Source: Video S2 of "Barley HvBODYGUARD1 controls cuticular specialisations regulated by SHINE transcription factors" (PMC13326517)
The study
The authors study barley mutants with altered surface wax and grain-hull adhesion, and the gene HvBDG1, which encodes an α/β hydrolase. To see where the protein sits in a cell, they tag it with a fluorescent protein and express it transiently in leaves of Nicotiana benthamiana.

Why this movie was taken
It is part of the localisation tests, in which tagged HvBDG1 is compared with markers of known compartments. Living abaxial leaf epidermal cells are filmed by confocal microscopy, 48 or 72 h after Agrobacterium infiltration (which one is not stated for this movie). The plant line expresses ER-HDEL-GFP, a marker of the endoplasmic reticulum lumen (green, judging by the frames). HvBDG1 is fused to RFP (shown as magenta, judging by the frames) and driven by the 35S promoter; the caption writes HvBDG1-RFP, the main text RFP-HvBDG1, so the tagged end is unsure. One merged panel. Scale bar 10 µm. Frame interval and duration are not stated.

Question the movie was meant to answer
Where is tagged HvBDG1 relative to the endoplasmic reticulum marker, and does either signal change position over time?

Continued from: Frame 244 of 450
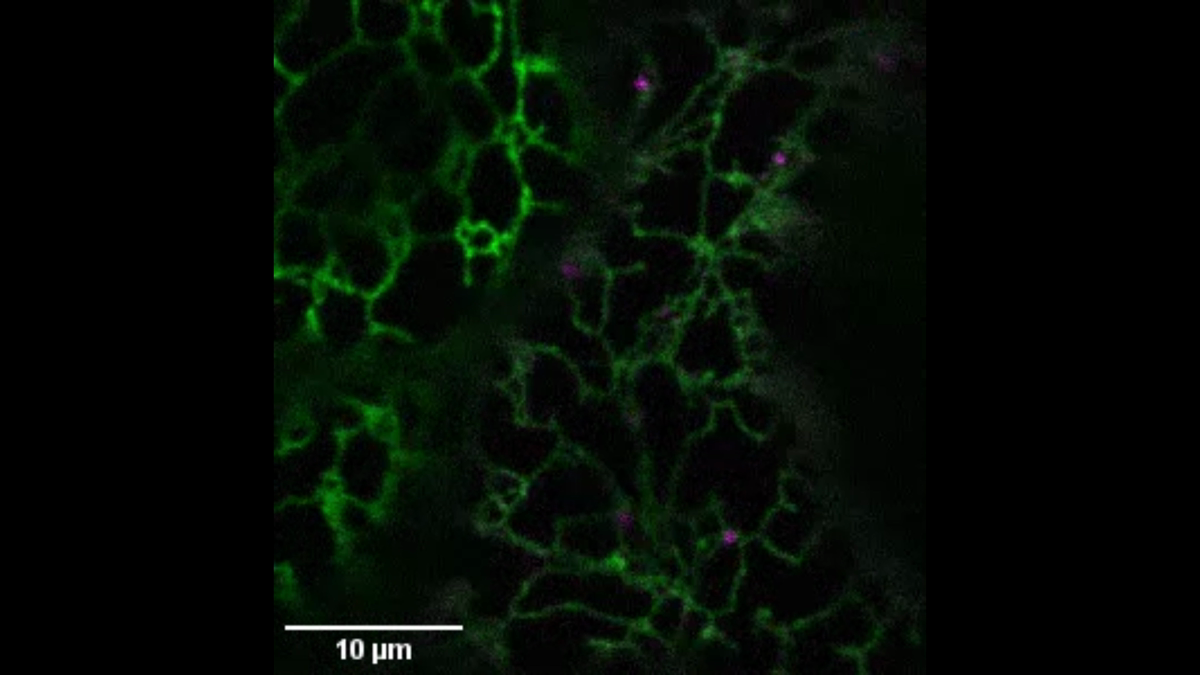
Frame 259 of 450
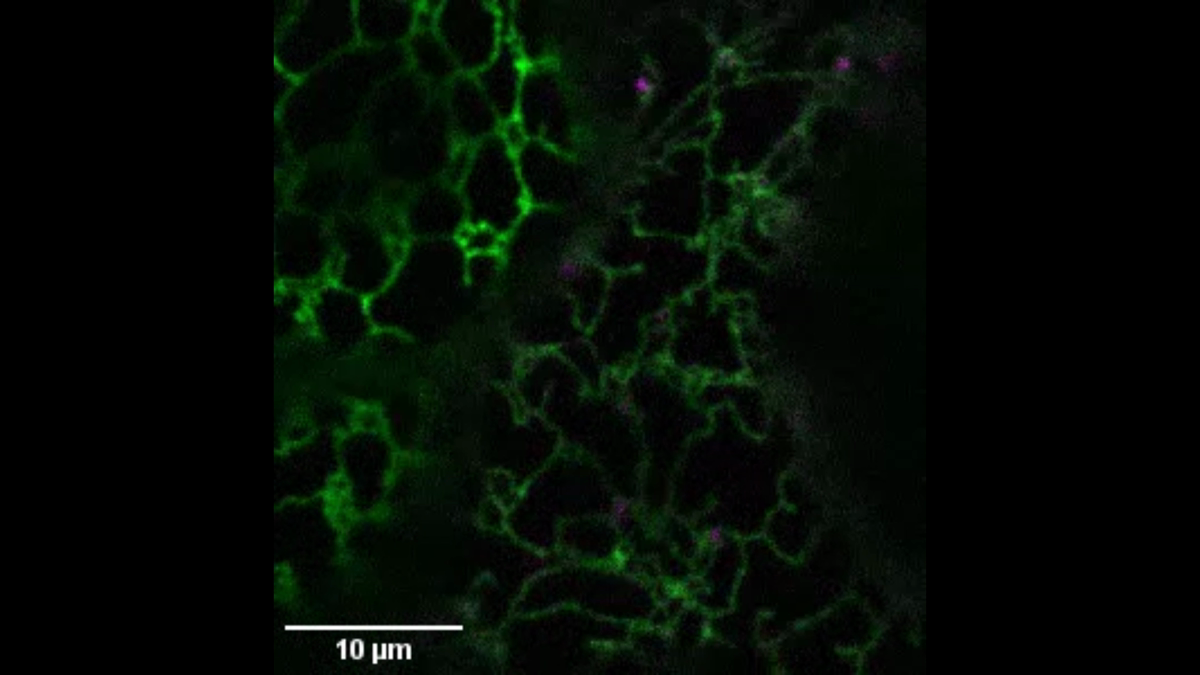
The taut ER strand in the expressing cell slackens and reorganises while HvBDG1-RFP leaves its end. The body there is gone, and a bright one now sits about 6 µm away near the upper cell edge, where loose parallel tubules and a newly straight tubule lead. One body running on along the ER would fit the earlier idea of actin-myosin pulling, but replacement from another depth remains possible. Below, the tight node loosens and the fork beneath it shifts about 2 µm down as two tubules become one strand, probably by zippering together. The sheet beside it breaks into a finer mesh, and HDEL-GFP gathers in a new knot on the lower strand.

Other HvBDG1-RFP bodies hold still by the upper loop and cell border, or shift under 1 µm lower down. In the neighbour, a thick junction spreads into a small mesh and the upper of the paired rings flattens, so even its long-lived sites are deformable.

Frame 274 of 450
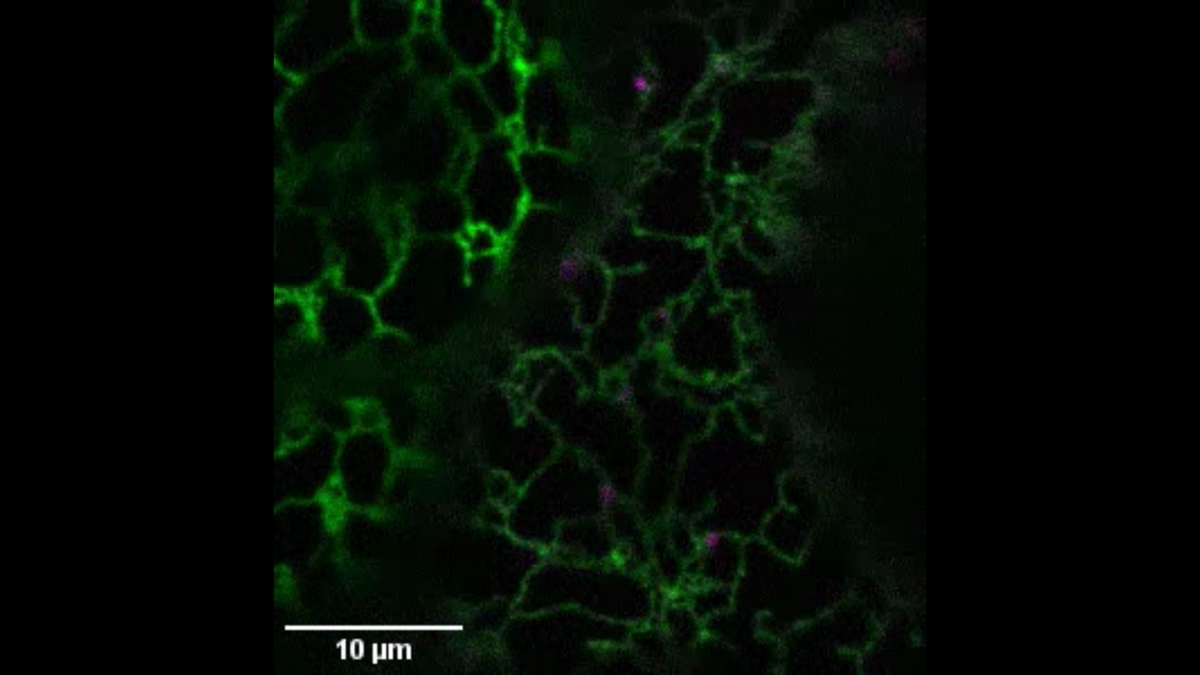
The bright HvBDG1-RFP body near the upper cell edge has left view, and the straight ER tubule that led to it has slackened. The tubule still spans the top of the large polygon, but it now bends and ends at the polygon's corner, about 2 µm short of where the body lay. Diffuse, fine ER fills part of that side, with only a faint RFP body beyond. Loss of tension after the body moved on would fit, but so would a local change of depth. Across the polygon, loose parallel tubules draw together into a strand, and the angular central loop rounds as HDEL-GFP thickens at its base. Lower down, an arched tubule meets the neighbouring strand at a new junction.

One lower HvBDG1-RFP body shifts about 1 µm, staying beside faint ER, while those by the upper loop and cell border hold their places.

In the neighbour, the flattened upper ring reopens while its partner's side fades, so this long-lived site deforms and partly recovers. The last images look like repeats.

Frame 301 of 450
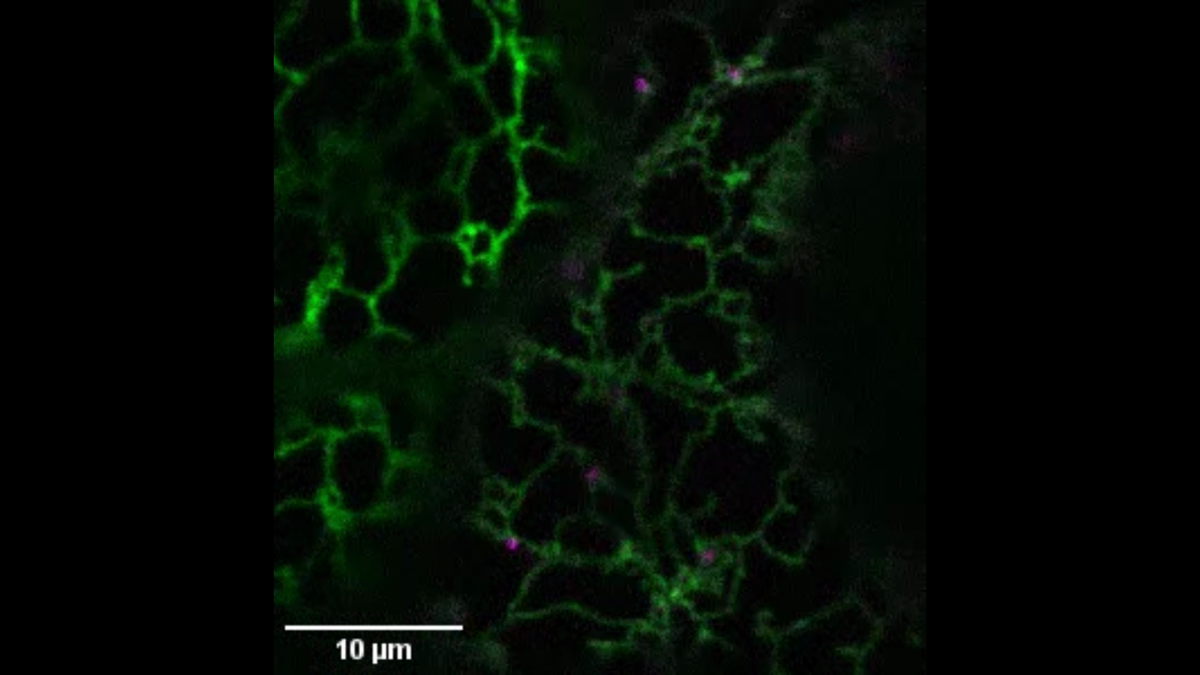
HvBDG1-RFP bodies keep arriving at the ER, and some then stay. One appears early on the lower-left strand of the expressing cell and is still there at the end, beside the same tubule. Another is later visible at the upper node, where several tubules meet and the ER was already richer in RFP than the tubules around it. A third sits at the end of a thickened ER strand near the upper cell edge; as that strand becomes diffuse, the body is replaced by a fainter one about 1.5 µm away, perhaps the same body leaving focus. One lower body moves about 1.5 µm, another shifts into the ER knot, and the one by the upper loop does not move. The cell-border body dims in place, probably from a change in depth or bleaching.

The arched tubules simplify into one side of an open polygon, probably by zippering, while small rings form by the central loop.

In the neighbour, one thick junction becomes a perforated mesh, then a compact strip, and a lower sheet narrows and opens a ring. The three-way junction between them holds, again suggesting anchoring.

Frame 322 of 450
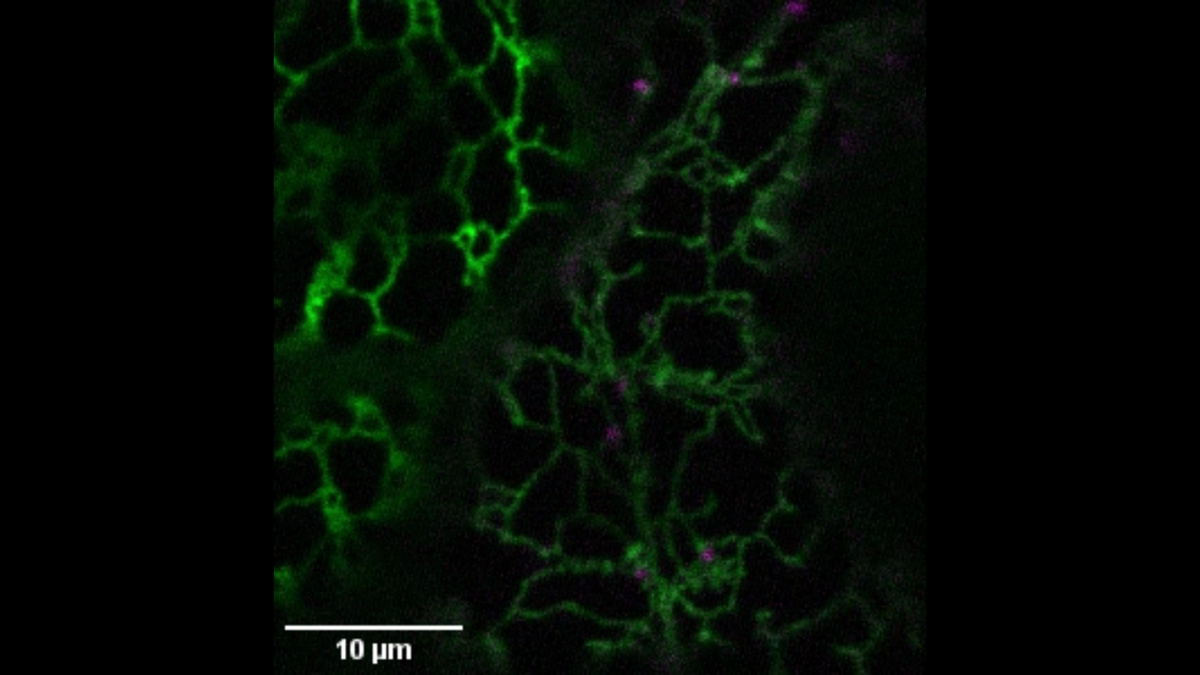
The expressing cell rebuilds its ER with straight tubules, and its HvBDG1-RFP bodies are redistributed again. A thin, straight tubule now crosses a lower polygon that was open before, and in the next polygon a faint strand near an RFP body sharpens into a second bridge. Such bridges suggest tubules pulled out and fused to the facing ER, probably by myosin on actin, though their growth was not caught. Below the upper polygon, a curved tubule straightens across its gap. Diffuse ER beside the upper polygon sharpens into strands, and the lower knot opens into a mesh.

The HvBDG1-RFP body that had settled on the lower-left strand has gone, so that stay was temporary. Another now sits about 7 µm away beside the central strand, too far to match. A mid-cell body is replaced by one about 2.5 µm away, perhaps the same one, and a bright one appears further along the upper strand. Those by the upper loop, upper node and lower mesh hold.

In the neighbour, the compact strip spreads into a perforated sheet and the paired rings' base draws to a point, while the three-way junction holds. The images show one step between repeats, so rates remain unknown.

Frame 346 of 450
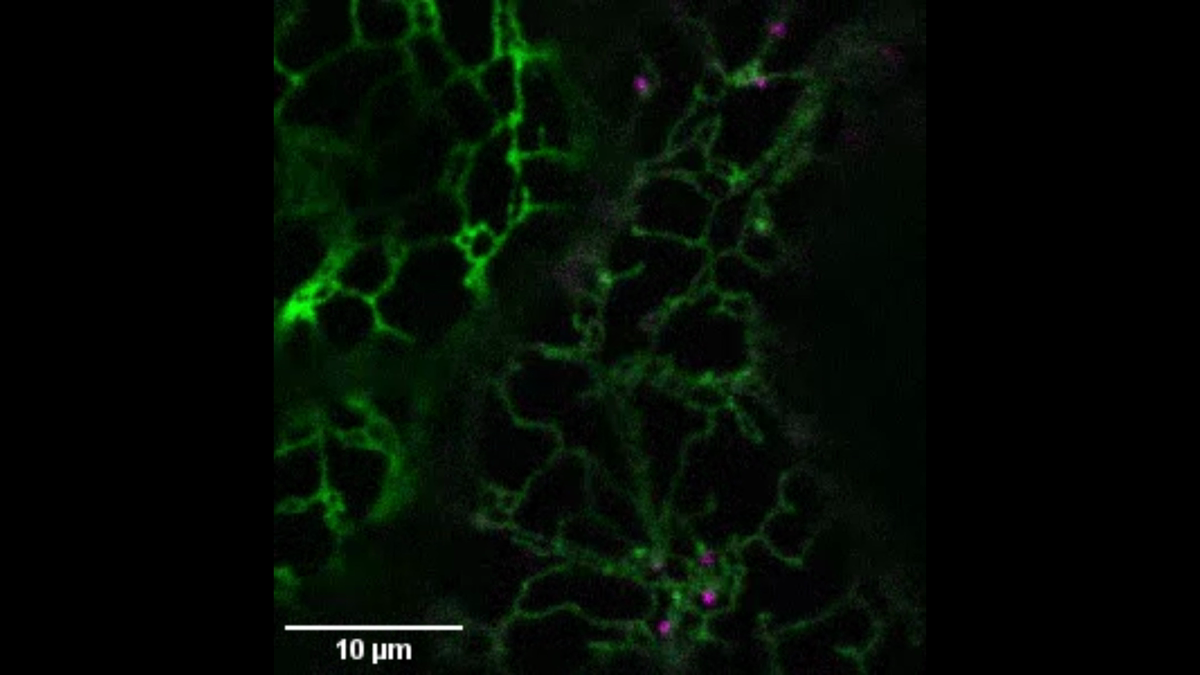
HvBDG1-RFP bodies and ER now move together at one site. The body at the upper node shifts about 1.5 µm along the polygon's edge in two steps, and the bright HDEL-GFP node beside it moves the same way. A second body, on the strand above, approaches by a similar distance. This is among the better evidence here for a physical link, although both could simply be carried by one actin-myosin stream. Lower down, one body shifts about 1 µm and fades, while two others appear in turn around the ER mesh. Two mid-cell bodies disappear, too far away to match. The upper-loop body and one in the mesh hold still.

The new bridges have different fates. One is lost in the first step, merging two openings and briefly leaving a short stub, as a retracting tubule would. The other grows fainter and shifts slightly but still spans its polygon. The upper diagonal strand bundles, then opens into tubules.

In the neighbour, the perforated sheet concentrates into a bright patch at its lower end, then spreads into a fine mesh along it. The three-way junction and paired rings hold, supporting anchoring.

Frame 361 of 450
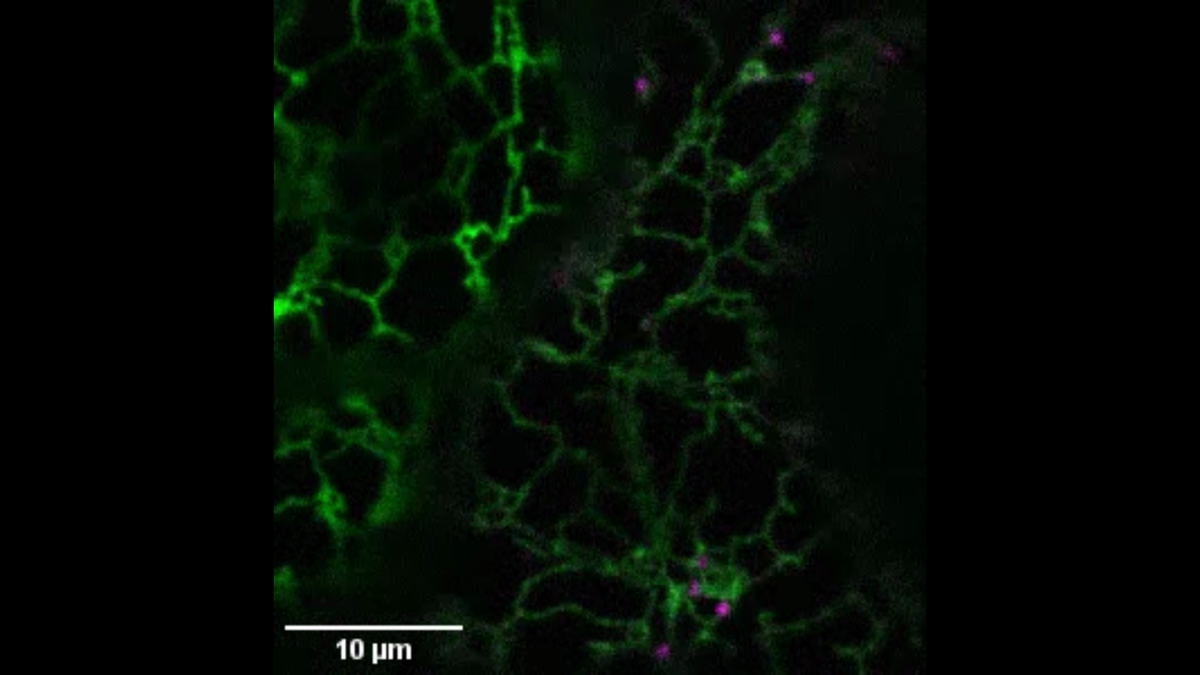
An HvBDG1-RFP body separates from the ER node it had seemed to move with, which weakens the physical link proposed in the last note. The node stays and rounds into a small ring that keeps a paler RFP-rich spot, while the body is replaced by one about 2.7 µm further along the tubule leading away from it. One body running along this ER track would fit, as would replacement from another depth. The second body, on the strand above, comes about 0.5 µm closer to the node. Lower down, the mesh gathers HDEL-GFP into a compact, sheet-like patch. Where one RFP body lay in it, two now flank the spot, each about 1 µm away, either by division of a cluster or by arrival of another. A further body sits about 1.3 µm lower, while the upper-loop body holds still. The bright bodies remain close to the ER, and the weaker RFP pool still follows its tubules.

In the neighbour, the bright strip withdraws into a smaller patch and leaves thin tubules. A side tubule loses its visible connection to the vertical strand, and the larger paired ring loses part of its wall, perhaps by tubule detachment or a depth change. The three-way junction holds. The early images repeat, so rates remain unknown.

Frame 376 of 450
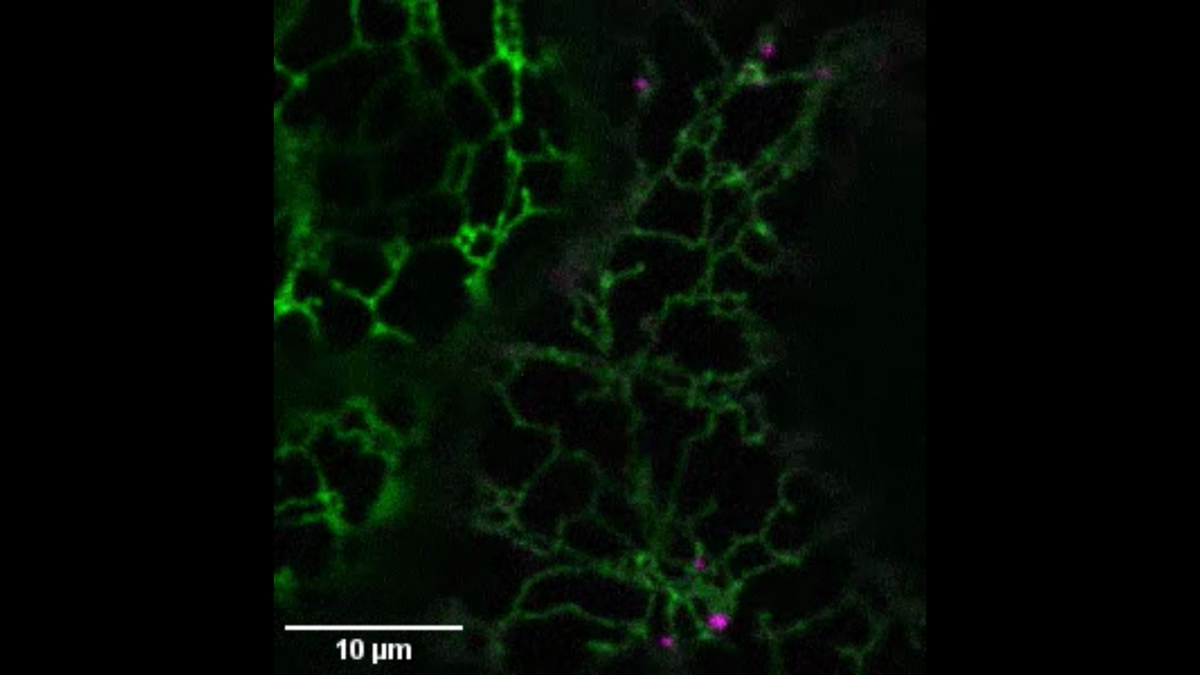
The ER restores some contacts and breaks another. In the neighbour, the side tubule that had lost its visible link again meets the vertical strand, and the larger paired ring has a complete wall, so those gaps were brief detachments or depth changes. The three-way junction holds, but one arm now ends freely, short of the thick ER it had reached. In the expressing cell, the compact lower patch loosens into strands, while a tubule near the cell border now reaches the central junction.

The HvBDG1-RFP body on the tubule leading from the upper ring moves about 0.9 µm outward and dims. The tubule still reaches it, consistent with tethering or travel along an ER track. In the opposite sense, the second body comes another 0.8 µm down its strand toward the ring. Within the lower trio, the middle body disappears and a larger, brighter one lies below. Its RFP signal is close to the sum of the middle and lower bodies before, so two bodies probably clustered there, though refocusing could also explain this. The upper-loop body stays parked. The change appears as one step after repeated images, so its speed is unknown.

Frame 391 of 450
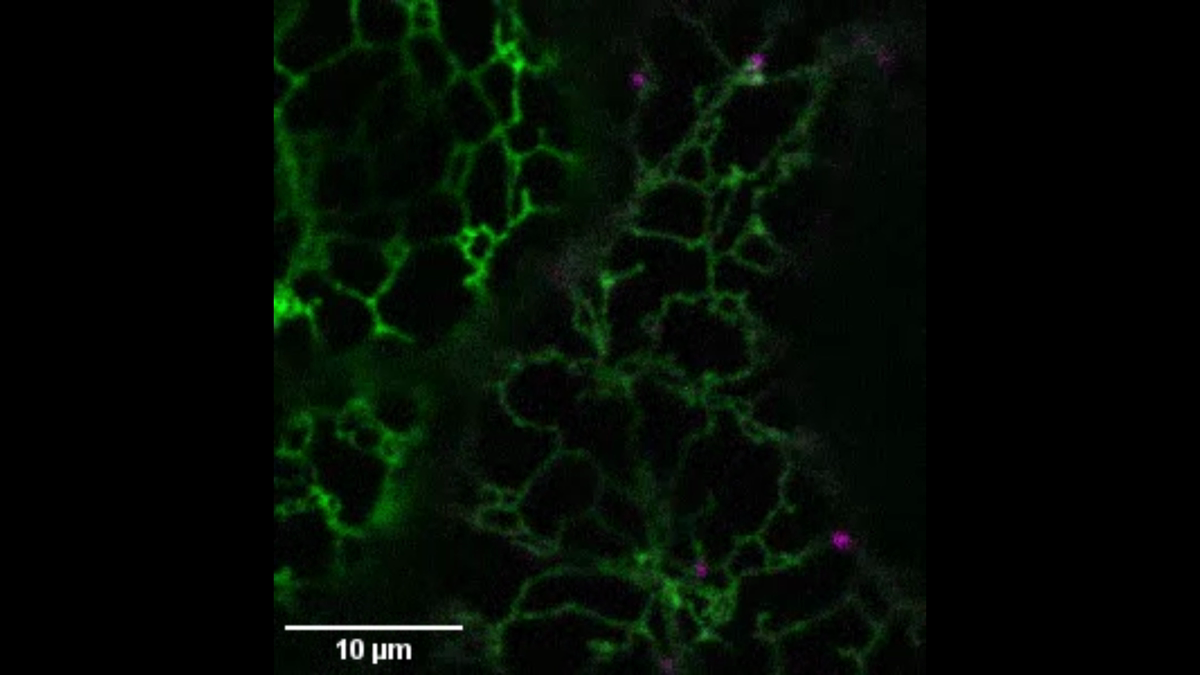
HvBDG1-RFP is redistributed around the expressing cell's ER again. The large body in the lower mesh has gone, and the compact ER there opens into small rings. A similarly bright body now sits about 8 µm away, near the tip of a tubule that reaches further toward the cell edge than before. One fast run is possible, but the gap is too large to match them. The second upper body completes its stepwise approach, moving about 1 µm onto the ER node, whose ring has condensed. This new contact comes from a different body than the one that left along the outgoing tubule, and that earlier body is no longer visible. A steady approach along one ER strand fits transport on a track better than random drift. The upper-loop body shifts under 0.5 µm and the mid-mesh one stays parked.

Toward the cell's far side, a curled tubule end now continues into a nearby loop, closing a large polygon, probably by tubule fusion. The angular tubule near the border rounds into an arc, as if tension had relaxed.

In the neighbour, the sheet below the paired rings shrinks to a knob, and lower ER resolves into small rings. The three-way junction holds. Early images repeat, so rates remain unknown.

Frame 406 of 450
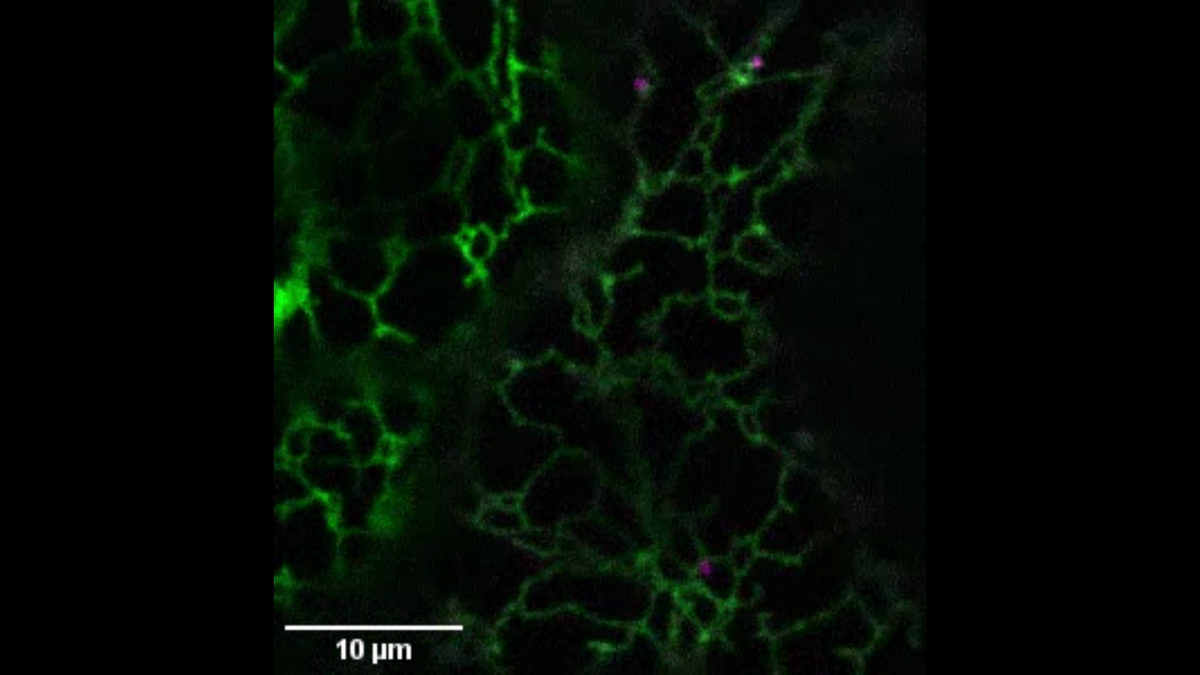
The expressing cell loses one HvBDG1-RFP body from view and the ER beside it shortens. The bright body near the lower cell edge has gone, and the tubule that reached toward it now ends about 1 µm further back. A tubule held out by the body and then released would fit, but both could have changed depth. Two fainter bodies also leave view and no new ones appear. The upper-loop, upper-node and mid-mesh bodies shift less than 0.5 µm. The ER node pulls slightly away from its RFP body, so that contact remains loose.

Around the parked mid-mesh body, the fine ER mesh opens into larger polygons, so the body does not require a fixed ER shape beside it.

In the neighbour, a thick upper junction separates into two long parallel tubules, an arched tubule loses its visible link to the vertical strand, and new tubules subdivide a lower polygon. HDEL-GFP gathers in a larger sheet at the side, while the paired rings and three-way junction hold. All this follows repeated images.

